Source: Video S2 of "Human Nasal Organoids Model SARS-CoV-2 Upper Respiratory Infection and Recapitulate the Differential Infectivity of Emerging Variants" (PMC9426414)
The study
The authors collect nasal epithelial cells from the inferior turbinate of healthy donors with a swab, grow them as organoids in Matrigel, and set up differentiation protocols meant to model the nasal epithelium for work on respiratory viruses. The native airway epithelium has four major cell types: ciliated, goblet, club and basal.

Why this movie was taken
It is part of the basic description of the flat (2D) format. Single cells from undifferentiated organoids were seeded on Transwell inserts, kept about 2 days in expansion medium, then about 8 days in a proximal differentiation medium. The text cites the movie before the section on changing the top-medium pH, so this is probably the original pH 7.4 condition, but this is not stated. No virus is mentioned. One panel, apparently unstained transmitted light (the paper names a Nikon Eclipse TS100 inverted microscope for videos), magnification 400x. No fluorescent marker is mentioned; colours report nothing specific. No clock or scale bar; frame interval not given. Of 241 frames, about 105 are distinct, so many repeat.

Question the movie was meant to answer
Is there any movement in the living differentiated monolayer, and if so, where and of what kind?

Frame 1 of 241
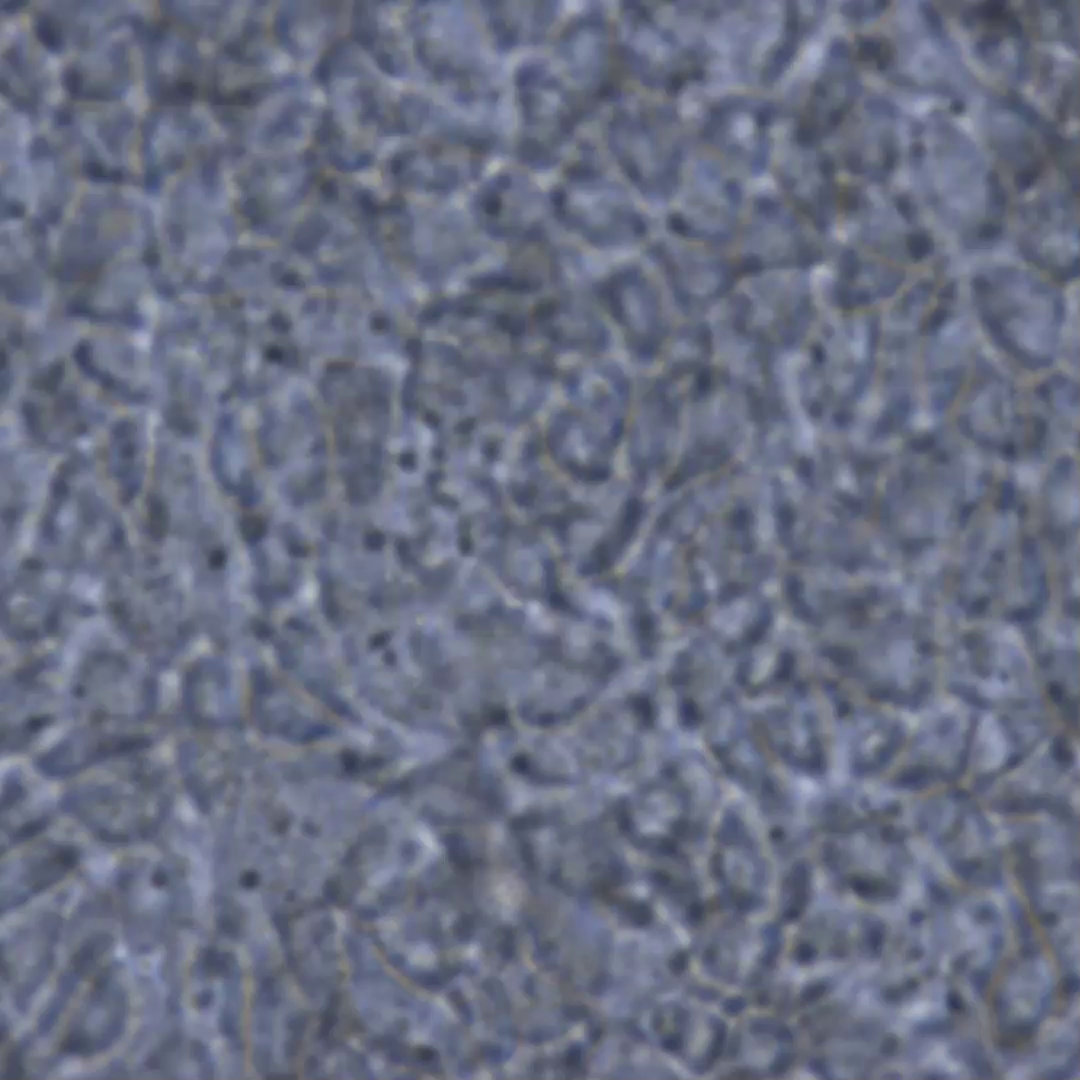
The nasal epithelium here has rebuilt itself as a living sheet: cells dissociated from organoids have spread over a porous insert and, after about eight days in differentiation medium, should have begun to sort into basal, club, goblet and ciliated types. In the native airway, basal cells renew the layer, goblet and club cells secrete mucins and protective proteins, and each ciliated cell carries many motile cilia. Dynein motors, powered by ATP, slide the microtubule doublets of each cilium past one another, so the cilia bend several to tens of times per second and propel mucus. The recording asks whether any cells in this monolayer have built such working machinery, and where.

At this moment the sheet is confluent: the cells press together in a mosaic of rounded, polygonal and elongated outlines, with no obvious gaps, made visible by refractive differences alone. The overlapping contours fit cells lying at more than one depth, though a slightly tilted or uneven layer would look similar. Small dark dots may be granules, vesicles, debris or pores of the insert. Without a marker, no cell can be assigned a type, and a single frame cannot reveal beating; ciliated cells should betray themselves as small patches of rapid, repeating flicker that stay in place while their neighbours remain still.

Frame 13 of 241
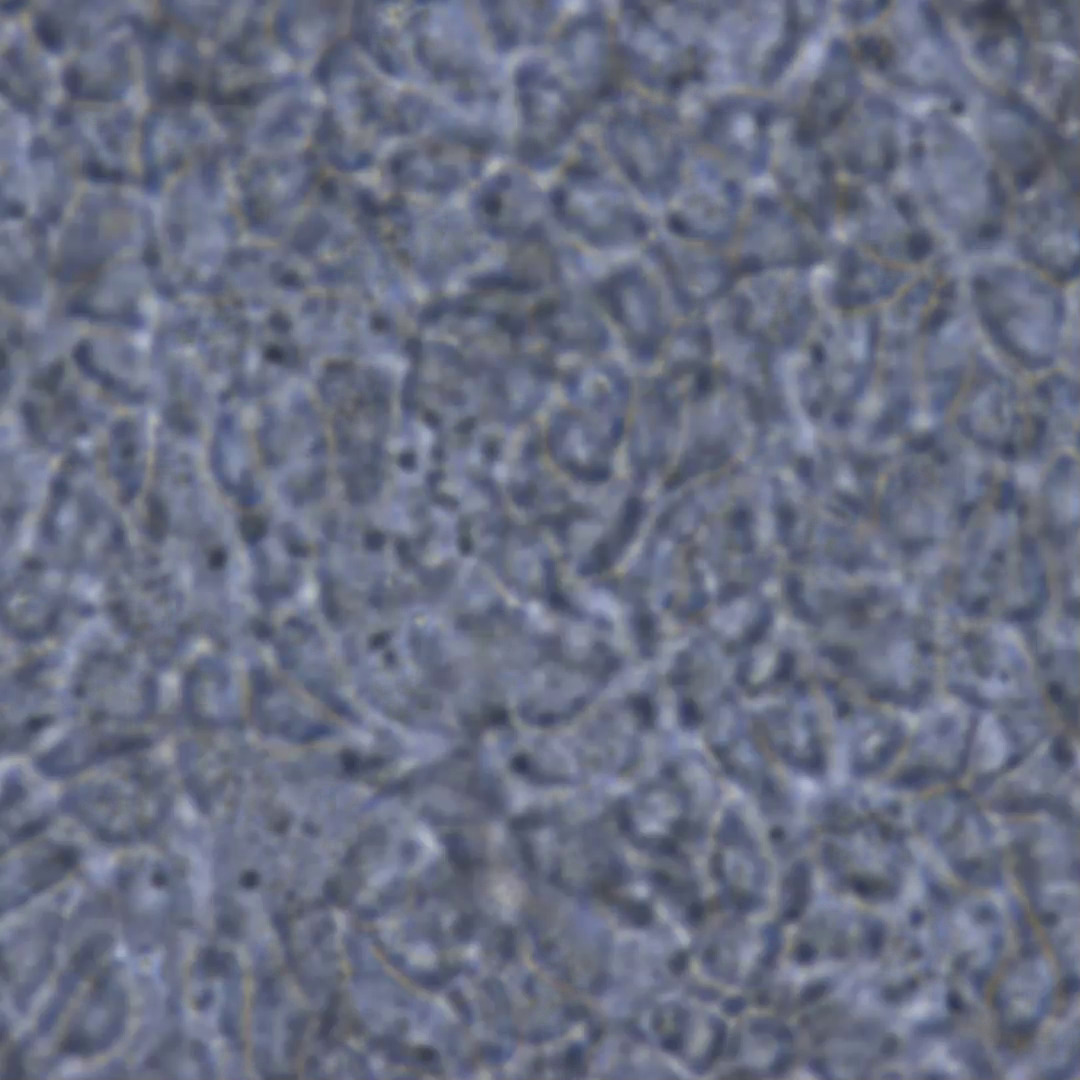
Scattered cells in the sheet already appear to be beating their cilia. Small patches about the size of a cell change texture with nearly every new image, while the cells between them are almost perfectly still. At least twenty such patches can be picked out, some at the field's edge and some well inside it, so this is a property of a whole subset of cells and not of one odd cell. Cilia bending above an anchored cell would do this; granules stirring inside the cytoplasm could look similar, and only a handful of separate images fall in this stretch, too few to read a rhythm.

The epithelium itself holds together: every cell outline I can follow keeps its shape and neighbours, with no cell crawling, dividing, rounding up or being extruded, although the unknown, probably short, interval would also hide such slow processes.

The dark dots stay put as well, so they are unlikely to be free debris carried by a surface current; attached material, inclusions inside cells or insert pores remain possible.

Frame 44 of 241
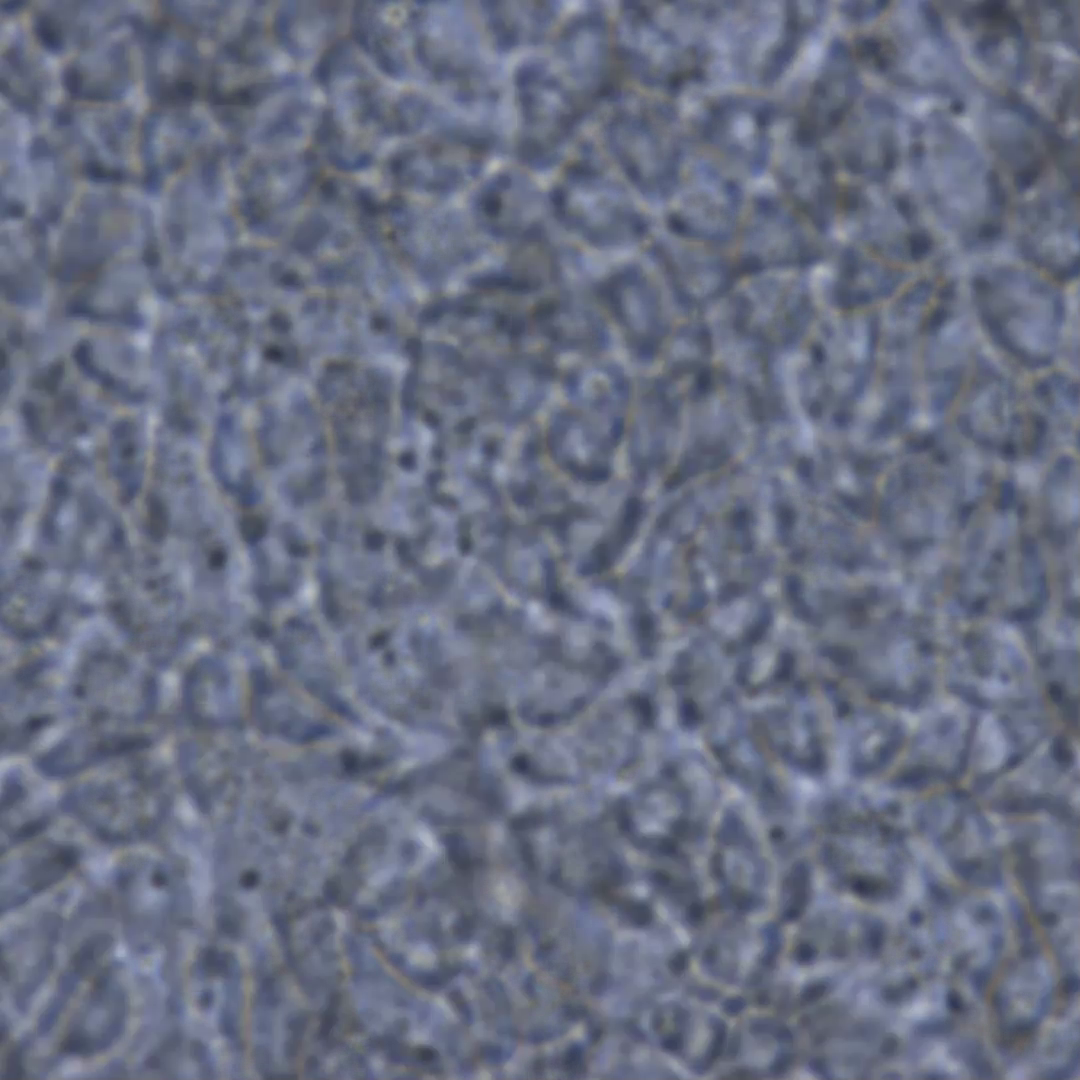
The epithelium is a mosaic of active and quiet cells: about twenty-five fixed patches, together roughly an eighth of the field, keep shimmering, and the cells around them do not. The sites are the same as before and none drifts, as expected if each is a tuft of cilia on an anchored ciliated cell. Several patches reverse with almost every other new image, which points to an oscillation rather than to a slow change of shape. In the native airway ciliated cells lie among secretory cells that have no motile cilia, so the quiet cells are probably secretory, basal or not yet ciliated, but nothing here labels them.

Not all motion has this fast character. The dark elongated cell varies only weakly, and the speckles over a rounded cell at the field's edge change more slowly, each image resembling the one before, so granules jostling in the cytoplasm or attached material would fit those two better. The rounded cell's close neighbour, by contrast, shimmers fast.

Borders and dark dots hold their positions, so there is no migration, extrusion or visible surface transport.

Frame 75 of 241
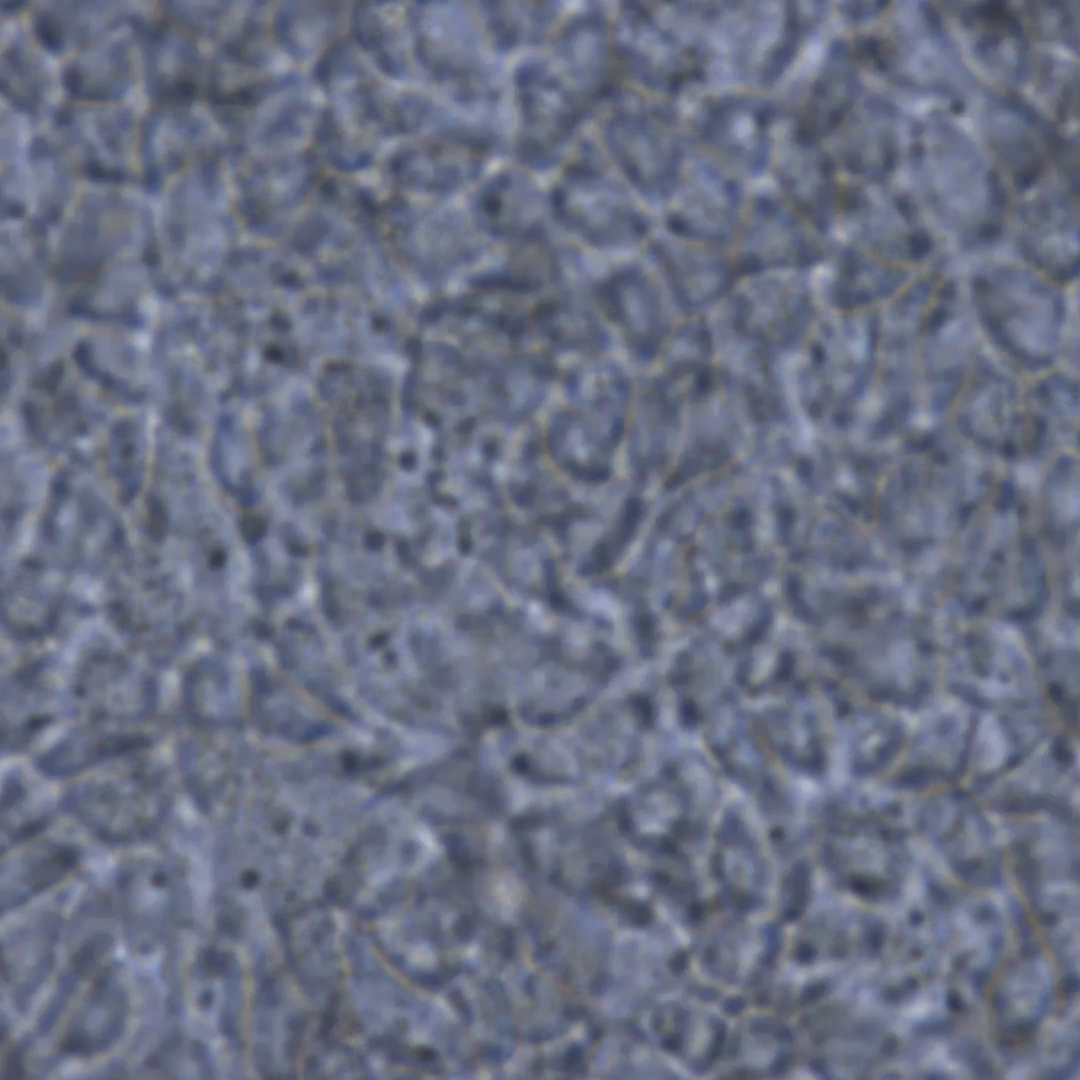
The ciliated cells keep working without pause: the same scattered patches shimmer as strongly as before, none has stopped, and no clear new one stands out. Steady activity of this kind needs a continuous supply of ATP to the dynein motors, so these cells look alive and powered, not twitching at random.

The patches do not change together. Some reverse from one new image to the next, others follow a different pattern, and touching patches are no exception. Each cell therefore probably sets its own beat, with little coupling to its neighbours. A compression artefact, or a vibration of the whole culture, would instead make distant sites change in step.

The slower motion noted over the rounded cell at the field's edge continues, its bright specks shifting gradually between images, and remains better explained by moving granules or attached material than by cilia. Borders, neighbours and dark dots again hold position, so the beating has not yet produced any visible transport across the surface.

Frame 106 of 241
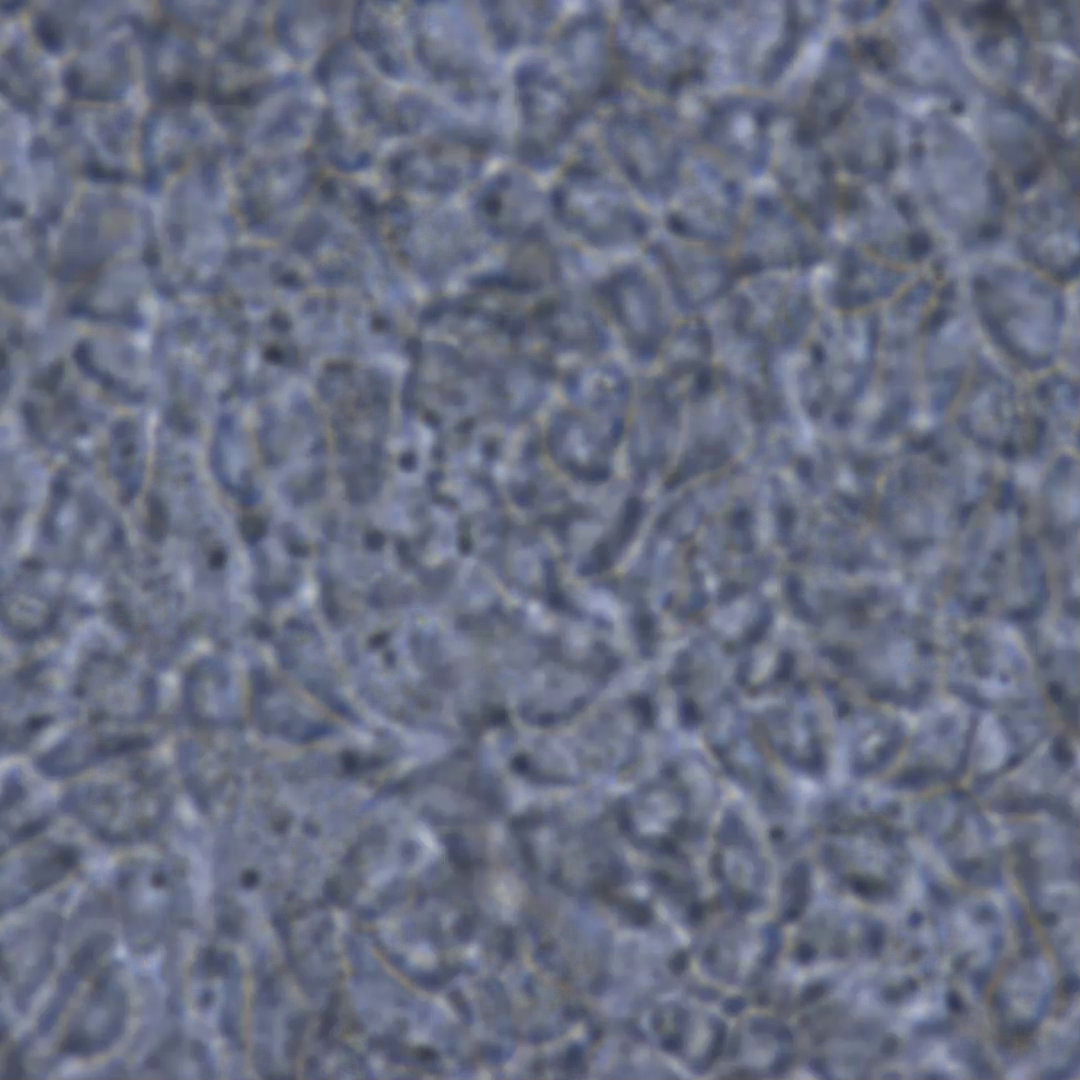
The beat is now easy to recognise as a back-and-forth motion: in about ten of the scattered patches the texture reverses and returns within roughly two new images, again and again, while cell borders stay fixed. A repeated return of this kind favours cilia, which must swing back after every stroke, over granules, which would wander. The other patches keep shimmering at the same places but with patterns too irregular to read at this sampling.

The two neighbours at the field's edge behave differently from each other. Over the rounded cell, the bright specks gather into a compact speckled ring that persists from image to image and turns over slowly, so it is probably a cluster of granules or material lying on the cell, perhaps stirred by cilia nearby. Its close neighbour shows short streaks that change with every new image, like the other fast patches, and is the better candidate for a ciliated cell.

Dark dots and borders have not moved.

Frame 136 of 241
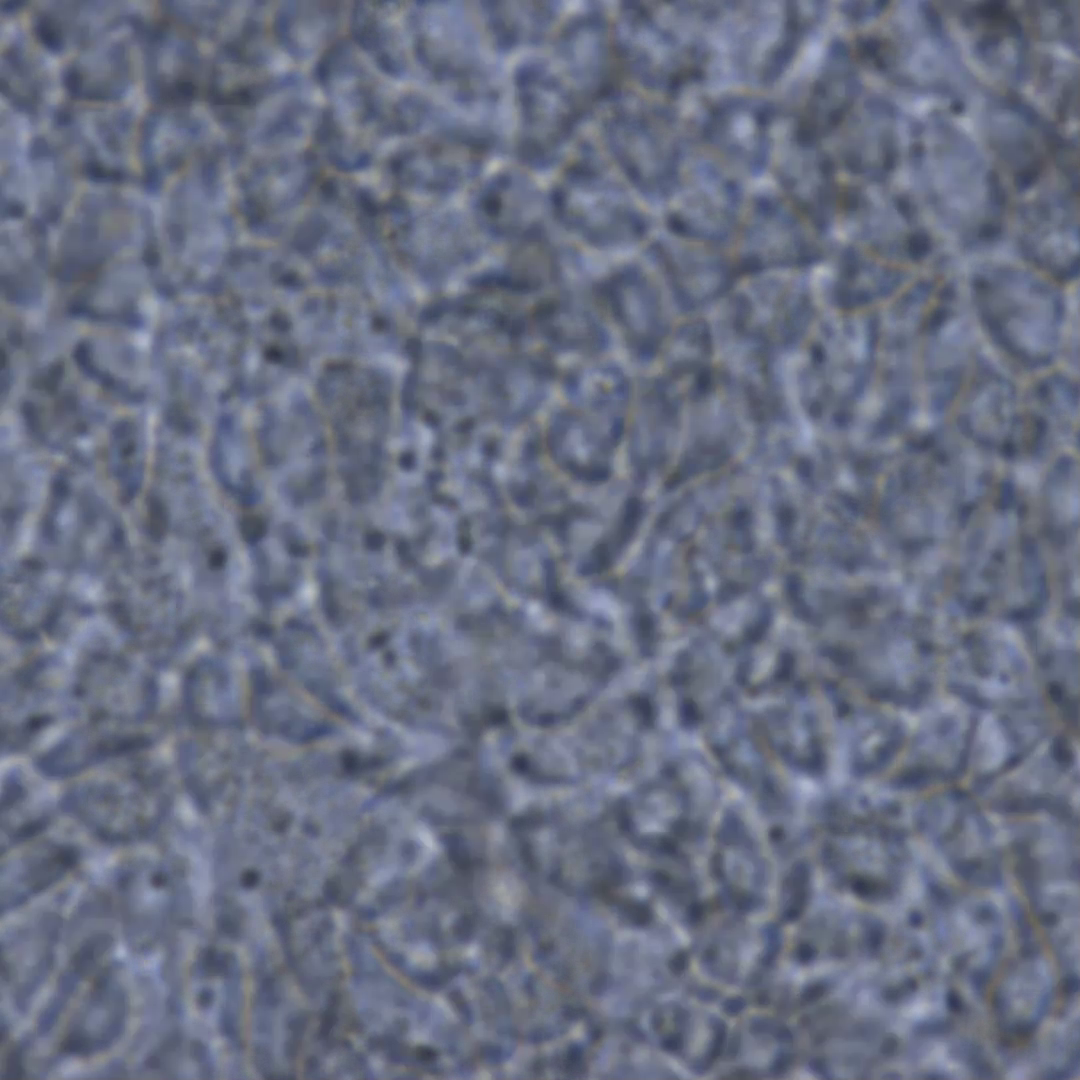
The scattered ciliated cells go on beating in place; all the patches followed so far remain active and keep their positions, and touching patches still do not move together.

The new event is at the rounded cell at the field's edge. Its speckled ring, compact until about frame 122, breaks up by about frame 127 and does not re-form, leaving separate specks over and beside the cell, while the cell's border stays where it was. A cluster of granules or surface material coming apart would explain this. The neighbouring cell, whose streaks keep changing with every image, may have stirred it loose, but no speck can be followed along a flow, so that is a guess. The ring's slow turnover and single break-up differ from the fast shimmer of the ciliated patches, and I would not count it as a beat.

The rest of the epithelium stays still and its dark dots do not drift. Any current made by the cilia is therefore too weak, or flows too far above the cells, to move anything else in view.

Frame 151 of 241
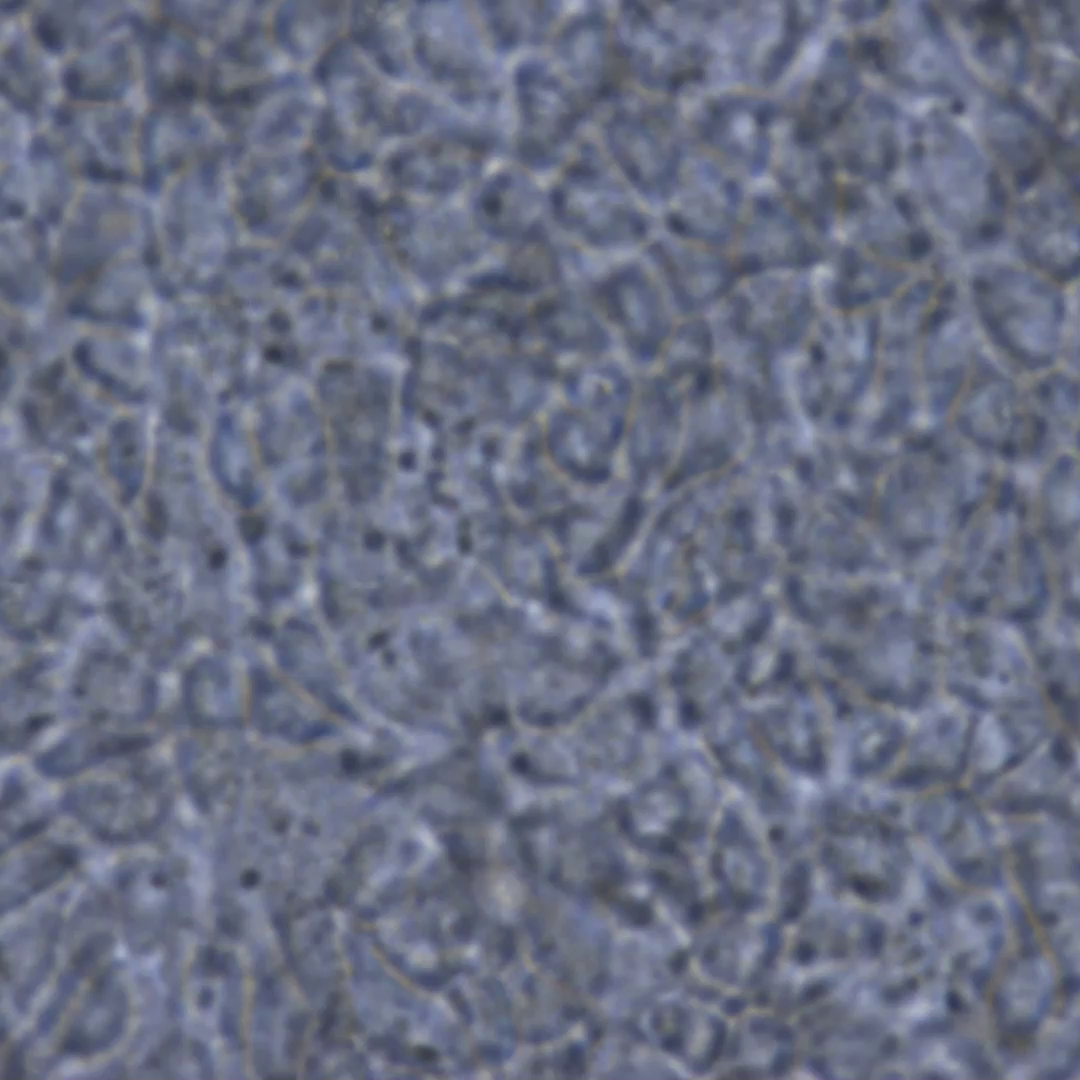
Enough of the beat has now been recorded to read a rhythm in many of the active patches, and it settles what they are: the shimmer repeats regularly, about once every two to three new images, which is what cilia driven by cycling dynein motors do and what randomly jostling granules do not. Individual patches each favour their own rhythm; two touching ciliated patches, for example, beat at clearly different rates. With so few images per beat, the true rate could be higher than it appears, and without the frame interval it cannot be given in beats per second.

All the sites remain at their places over this stretch, so the ciliated cells are numerous and spread through the sheet rather than limited to the pair at the field's edge. The rounded cell of that pair has not regained its ring, while its neighbour still shimmers fast.

At the very end the fine grain of the whole field changes at once, including cells that were always still; that is the video being re-encoded, not a response of the tissue. Borders and dark dots do not move.

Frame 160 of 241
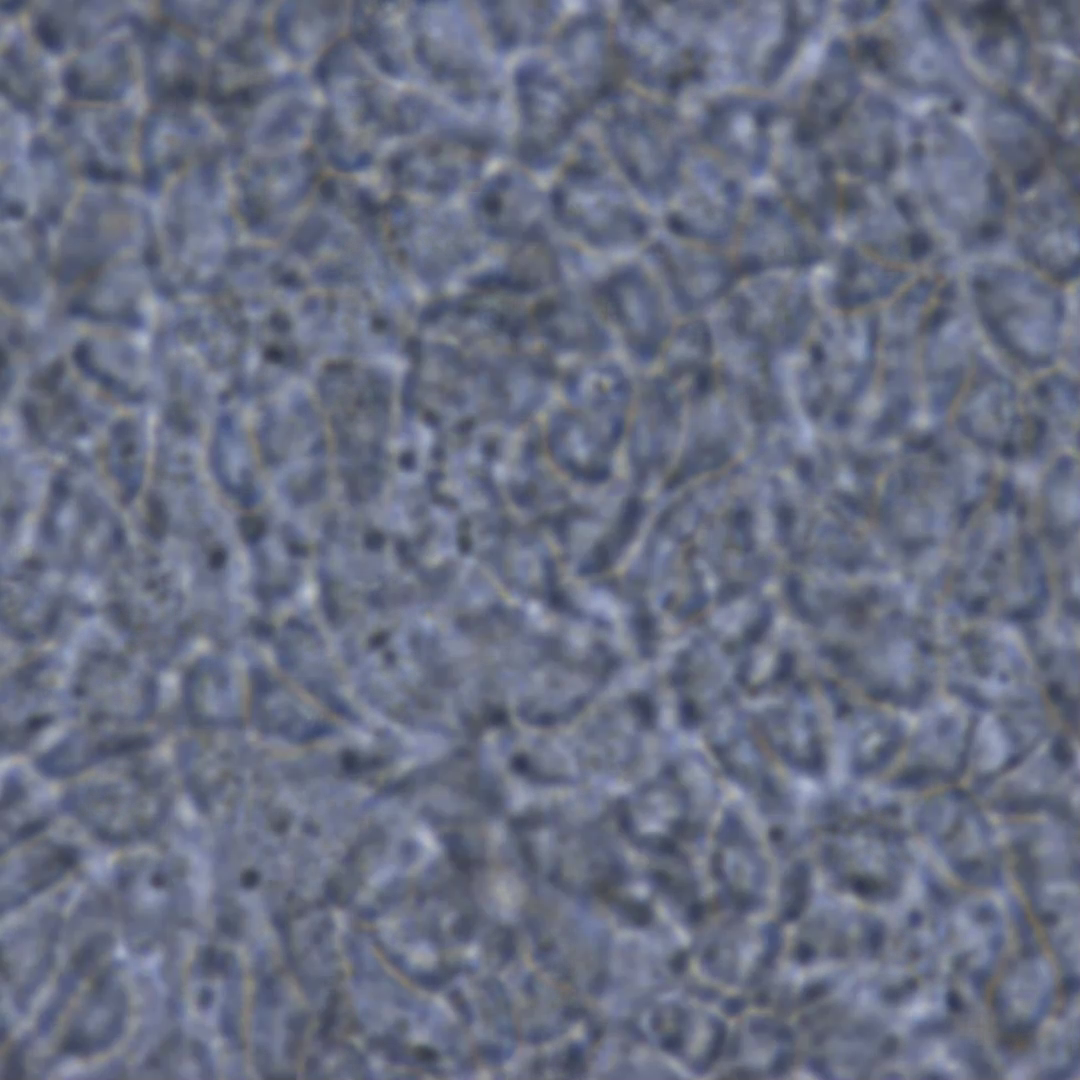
The ciliated cells beat on through this short stretch at the same scattered sites, with borders and dark dots unmoved. No cell starts, stops or changes its place.

Fine grain also sharpens across much of the field, in quiet cells as well as in active ones, including the dark elongated cell. This shared sharpening follows the re-encoding of the picture and fades out within a few images, so it says nothing about the cells. Once it has passed, only the familiar patches still change while the cells between them are still again, which separates a real, local beat from a whole-field artefact.

Too few separate images fall here to read a rhythm, so this stretch adds only that the beating is uninterrupted.

